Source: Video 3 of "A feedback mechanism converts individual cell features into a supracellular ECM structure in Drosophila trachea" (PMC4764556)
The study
The authors use the tracheal system of Drosophila embryos and larvae to ask how epithelial cells and the chitin-rich extracellular matrix lining the tube lumen relate to each other during development. They compare F-actin and chitin in wild-type and mutant animals, in fixed tissue and live, mainly in the dorsal trunk, the main tracheal branch.

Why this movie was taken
It is the wild-type reference for a matching movie of a mutant in kkv, the chitin synthase gene. A live wild-type embryo is seen from a lateral view. Tracheal cells express UtrGFP, which labels F-actin, under the tracheal driver btl-GAL4. Single panel, greyscale, apparently inverted so that stronger signal is darker. Confocal Z stacks were taken every 5 min for 2-3 h in embryos between stages 14 and 17, according to the methods; the file has 21 frames, and the exact stage and times of this clip are not given. No clock or scale bar is visible in the two frames checked.

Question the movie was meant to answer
How is F-actin distributed in wild-type tracheal cells, and does its distribution change over time?

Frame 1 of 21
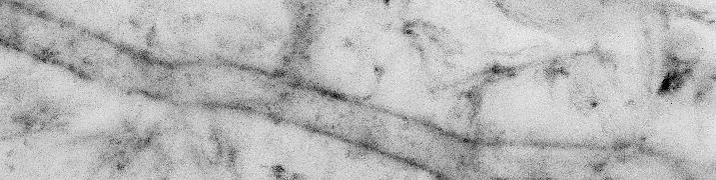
The dorsal trunk is an epithelial tube, one cell layer thick, whose cells turn their apical faces inward onto the lumen. Here it crosses the field obliquely, and UtrGFP reports F-actin in its cells. The signal is strongest along the two sides of the tube, where the wall is seen edge-on and actin-rich apical cortex is probably stacked along the line of sight. A side branch leaves the trunk on its upper side, and thinner tracheal branches with actin-rich spots lie beyond it.

In work on other fly embryos, trunk cells secrete chitin into the lumen while it widens and lengthens. Late in embryogenesis, their apical actin gathers into bundles running around the circumference, in register with the taenidia, the cuticle ridges that keep the airway open yet flexible. The wild-type sequence seen here is the baseline for asking whether actin still organizes normally when kkv mutants cannot make chitin.

At this moment the trunk is already a continuous tube, about one-eighth as wide as the distance between its two main bends, but the actin across its face is faint and grainy, with no regular transverse rings resolved. The cells have probably not yet assembled bundles, although fine ones could be lost in the noise. One frame cannot fix the stage.

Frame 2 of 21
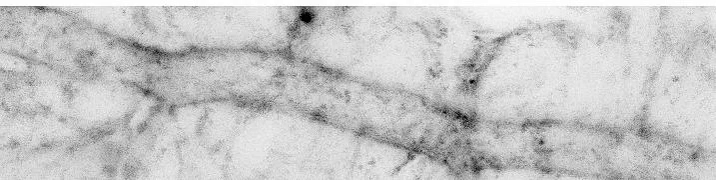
The trunk is widening: the distance between its walls grows by about a quarter, while the distance between its two bends stays the same. A change of magnification would enlarge both, so the cells are probably enlarging the tube around its circumference, although this frame is also better focused and rolling of the embryo may add to the step. In other work, secretion of luminal material accompanies growth of the apical membrane while the tube expands in diameter (PMC5517075), but this marker does not show secretion.

Their actin keeps the same broad arrangement. UtrGFP still marks both edges of the tube, and the face between them remains grainy, with scattered spots but no repeating transverse rings. Some side branches show clearer connections to the trunk, and a dense patch of actin beyond it has gone. The embryo has probably moved or the focal range has changed; the cells need not have lost that actin or grown new branches.

Actin looks denser where a side branch meets the trunk, and a diffuse band crosses the tube there. Crowded cell borders or fusion cells could explain it, but this marker alone cannot distinguish them.

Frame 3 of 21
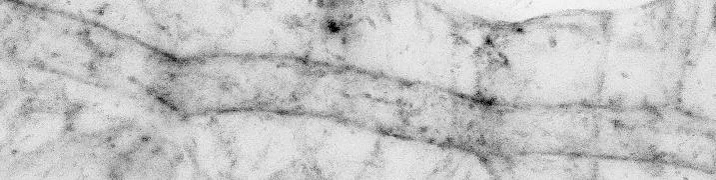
The trunk continues to widen, by about 6% in this step, while the distance between its bends stays the same. This supports growth around the circumference, now at a slower pace than the first step suggested.

The tube also shifts as a whole: one end has moved up and the other slightly down, so the trunk lies less obliquely. Branches and other tissue around it have changed position or focus too, so this shift is probably movement of the embryo rather than remodelling within the tube. The actin layout is unchanged.

UtrGFP now traces the two walls as thinner, more continuous lines, probably because they are in better focus. The dense actin at the side-branch junction persists through the shift, and a similar concentration lies at the other bend in the trunk. Such recurring sites may be where neighbouring tracheal segments fused, since fusion cells form actin-rich contacts in other work (PMC5028017), but folded or overlapping cells could look similar.

Between these sites the apical face stays grainy, with no regular transverse rings resolved.

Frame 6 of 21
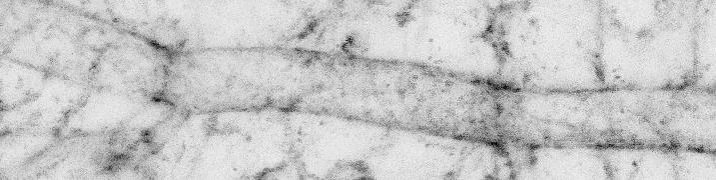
The trunk cells keep enlarging the tube: over these three steps it widens by about 13%, at a steady rate, while the distance between its bends grows only about 5%. Growth is thus mainly around the circumference, with the first sign of lengthening. Steady widening across changing focus is hard to explain by movement alone.

The cells have still not assembled resolvable rings; actin lies along the two walls, the face between them stays grainy, and its spots do not persist in the same places.

The lasting feature is actin at the two bends. At one, dense patches on opposite walls persist, joined by a diffuse band, with tracheal branches meeting the trunk on both sides. That makes a branch junction at least as plausible as the fusion site suggested earlier. At the other bend, a faint transverse line now links the two wall patches, as a ring of cell contacts around the tube would; this fits a fusion joint better, but remains a guess.

Outside the trunk, actin-rich spots and short processes change shape within minutes, probably through protrusive activity in finer branches, although focus shifts contribute.

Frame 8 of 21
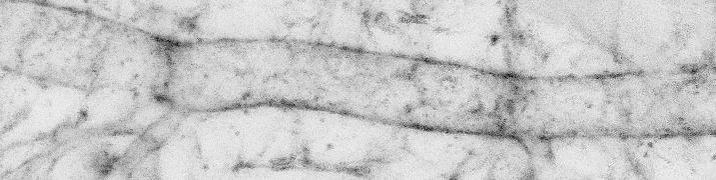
The trunk keeps widening, by about 9% over these two steps, and its bends move about 5% farther apart, so the cells are enlarging the tube mainly around its circumference and, more slowly, along its axis. They still keep most of their resolvable actin along the walls and at the two bends, and no circumferential rings have appeared between them. The tube is therefore growing without any resolvable bundle array. Both walls read as smoother, more continuous lines, but focus has also varied, so this need not mean added actin.

At one bend, the line across the tube broadens into a diffuse band and then sharpens again, still joining the same wall patches. A persistent ring of cell contacts, tilting or passing through focus, would explain this, and strengthens the case for a fusion joint without proving it. At the other, a branch now curves clearly out of the lower wall beside the transverse actin band, supporting a branch junction; a fusion joint could lie there too.

The lower wall between the bends bows slightly more, which widening and slight lengthening could produce, though embryo movement may contribute. Short, irregular actin streaks on the face may be parts of cell borders, but they do not repeat as rings would.

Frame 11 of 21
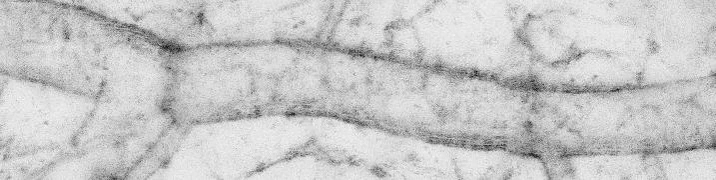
The trunk cells still have no resolvable circumferential rings, but their borders may now be emerging. Several short, faint transverse actin lines cross the face between the bends and keep their positions over the last two time points, unlike the earlier shifting spots. They are few and widely spaced, so cell junctions fit better than bundles built in register with taenidia. One line continues from a thin branch above the trunk and may simply be that branch overlying it.

The tube goes on growing in both directions: it widens by about 8% over these three steps, and the bends move about 5% farther apart. It is now about three-quarters wider than at the start but only about 15% longer between the bends, so growth so far has been mostly circumferential.

At the bend with the broad actin band, the lower branch opens out with two actin-lined walls that join the trunk wall, as expected of a hollow branch. This firmly supports a branch junction, without excluding a fusion joint nearby.

The walls now look split into parallel strands, which probably reflect embryo movement during the stack, perhaps muscle twitching, rather than longitudinal bundles.

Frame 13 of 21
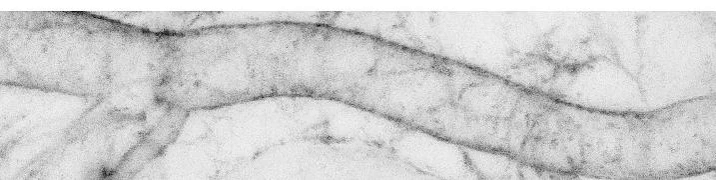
The trunk's widening levels off between the joint and the trough, while lengthening continues: width changes by only about 2%, but the two bends move about 6% farther apart. The tube also becomes more sinuous, its arch staying nearly fixed while the next trough deepens and moves away over both steps. Elongation between anchored ends could cause such bowing, as it does in other work on late embryos, though embryo movement probably contributes. The switch from circumferential to axial growth fits other work, in which lengthening follows expansion in diameter (PMC5517075).

The wall strands are already gone one time point later, leaving single sharp actin lines, which supports movement rather than longitudinal bundles.

The cells still show no regular circumferential rings. Instead, a few curved actin lines partly enclose paler patches on the face, better matching the outlines of flat cells than bundles in register with taenidia. Their positions have shifted, so I cannot match each to the earlier lines.

At the steadier bend, the transverse line sharpens and then blurs again, still joining opposite wall patches. A hollow-looking branch leaves beside it, so the suspected fusion joint also lies near a branch. At the other bend, the wall patch and transverse band are much less distinct, and the branch has largely left view; this need not mean actin loss.

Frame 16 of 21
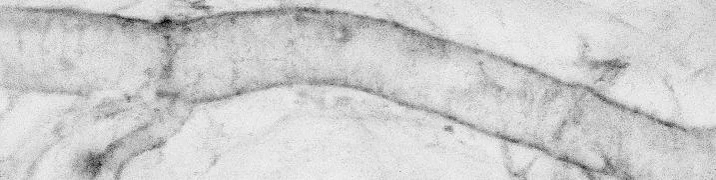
The trunk keeps lengthening along its axis: the two bends move about 10% farther apart over these three steps, faster than before. Its width no longer changes near the arch and rises only slightly toward the trough. The sharp transverse joint stays put, while the trough and the thin branches below the trunk move farther from it at every step. Because displacement grows with distance from the joint, this looks like stretching rather than whole-embryo drift. However, the actin-rich patch above the trunk travels a similar way, so movement of the surrounding tissue contributes or is coupled to it.

At the steadier joint, actin resolves into a narrow, partly beaded line joining denser wall patches, again beside the hollow branch. This continues to favor a ring of contacts at a fusion joint, now probably in better focus.

Toward the trough, a clearer oblique line meets a notch in the upper wall, beside what is probably the mouth of the hollow branch seen earlier. It is therefore probably the other bend's transverse band, carried along as the tube lengthens. Faint, closer-spaced streaks lie beside it, with similar streaks beyond the steadier joint. These could be early circumferential bundles, but they are patchy and do not form a regular series, so cell borders or noise remain plausible.

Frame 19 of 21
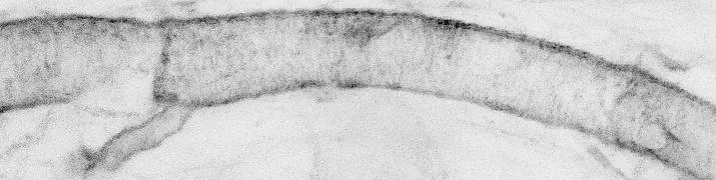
The trunk keeps lengthening without widening. Measured from the sharp transverse joint, the actin spot on the arch and the notch in the upper wall farther along, probably the other junction, both end up about one-eighth farther away. This proportional spread is what stretching along the axis predicts, and it strengthens the elongation idea, which in other work depends partly on trunk cells lengthening along the tube (PMC5517075). The arch also flattens as the trough leaves view, so straightening or tilting of the embryo could account for part of it.

The joint briefly looks doubled and then becomes a thin, beaded actin line from wall to wall, consistent with a persistent ring of contacts blurred by movement.

Fine, closely spaced transverse streaks now give the face a faint grain on both sides of the joint, clearest in the last two time points. Circumferential bundles may be starting to assemble, but the streaks are still too weak and irregular to count as rings. The spot on the arch changes from a small ring to a wedge, perhaps a cell corner changing focus.

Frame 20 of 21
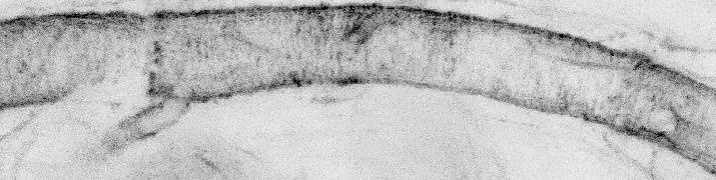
The trunk cells probably now have early circumferential F-actin bundles on their apical faces. The fine transverse streaks from the last interval stand out more clearly between the joint and the arch, in closely spaced series. They also appear farther along near the lower wall, where they tilt to stay roughly perpendicular to the curving axis. Cell borders would be sparser and would outline cells, so bundles now fit better, consistent with the arrangement known to prefigure taenidia. The streaks are still short and broken, and no ring can be followed from wall to wall. Signal and noise rise together across the image by about a third in this one step, including along the walls, so the darker streaks cannot be read as added actin; their order is the better evidence.

The joint's actin remains a row of beads, with clearer gaps, as separate contacts around a fusion ring might appear, while its hollow side branch fades, probably out of focus.

Elongation slows or is hidden by movement: the pale patch and notch at the far end move only about 2% farther from the joint, and the arch spot barely moves. Width is unchanged.

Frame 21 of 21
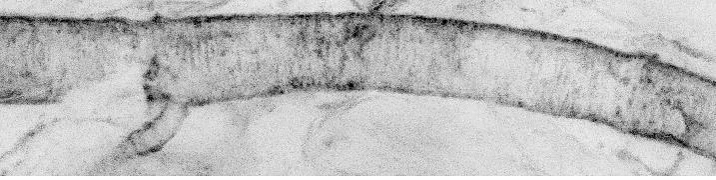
The trunk cells keep the fine circumferential F-actin pattern that had just become visible, which makes early bundle assembly more convincing than a single sharp time point did. Closely spaced transverse streaks persist between the joint and the arch, and are now clearer toward the far end, where they still tilt with the curving axis. UtrGFP therefore supports a change from grainy apical actin to a partly ordered array. The streaks remain broken, and no ring crosses from wall to wall, so better focus may still contribute and the array is probably incomplete.

The side branch at the joint again shows two sharp actin-lined walls, so its fading in the last note was focus, not actin loss. The joint's beads persist mainly in its lower half.

The far pale patch and wall notch move farther from the joint, while the arch spot barely does. The far trunk also straightens, so this step alone cannot separate cell elongation from a change in tilt. Width is unchanged.

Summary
The dorsal trunk is an epithelial tube whose cells face the lumen with their actin-rich apical surfaces. Times assume 5 min per frame. From 0 to about 50 min (frames 1-11), UtrGFP marked mainly the walls, side-branch junctions and a persistent transverse joint; the face between them was grainy, with a few lines that were probably cell borders.

The tube grew in two overlapping phases. It widened by about 80% between 0 and 55 min, at nearly every step, then stayed level. The distance between its two junctions rose only about 15% by 50 min, then grew faster, to about 60% above the start by 100 min. Tilt and straightening may contribute to the length, but smooth widening without matching lengthening is not a magnification effect. In other work, too, axial growth follows expansion in diameter (PMC5517075).

Fine transverse streaks were doubtful at 75 min, faint at 85-90 min and clearest at 95-100 min (frames 20-21). They probably represent circumferential bundles assembling. In other work, such bundles align with the taenidia, the ridges that support the airway.

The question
The movie answers this partly. In wild-type cells, F-actin is concentrated along the walls and at junctions, with weaker, grainy signal across the apical face (frames 1, 6 and 11). The distribution does change: by frames 19-21, much of the face carries closely spaced transverse streaks, which tilt with the curving tube and so follow its axis. The study's other wild-type movie, with a different actin reporter, also widens before transverse striping appears.

The movie does not show complete rings, their spacing or a precise onset. Frames 20-21 are brighter throughout, background and noise included, so it cannot show how much apical F-actin increased. One embryo, without a chitin label, cannot show that bundles match taenidia or depend on chitin. That needs the kkv movie and co-labelling.

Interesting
1. Nearly all widening precedes visible bundles, and it stops about half an hour before they are visible. Resolvable bundles may therefore be needed neither for that expansion nor to end it, although finer ones could be missed; they may instead stabilize diameter during lengthening. Confidence is moderate for the order and low for causation. Measure diameter and streak periodicity in several embryos with a lumen marker, then perturb DAAM, a formin that organizes these transverse bundles (PMC10564452).

2. The transverse joint persists and is beaded from about 80 min (frames 17-21), beside a hollow branch; the other junction has a transverse band beside a hollow branch too. Each may be a fusion-cell ring whose contacts remain distinct from the neighbouring bundles. Confidence is moderate for a stable joint and low for its identity. Image E-cadherin and a fusion-cell marker with UtrGFP at higher resolution.

3. A sharply bounded pale area lies beside the joint, interrupting the lower wall (frames 19 and 21), with a similar pale area in frames 6 and 11. It could be a cell with weak btl-GAL4 expression, low actin or a surface out of focus. Confidence is low. Co-express a membrane reporter and stain endogenous F-actin with phalloidin: a weak driver would dim both reporters but not phalloidin.

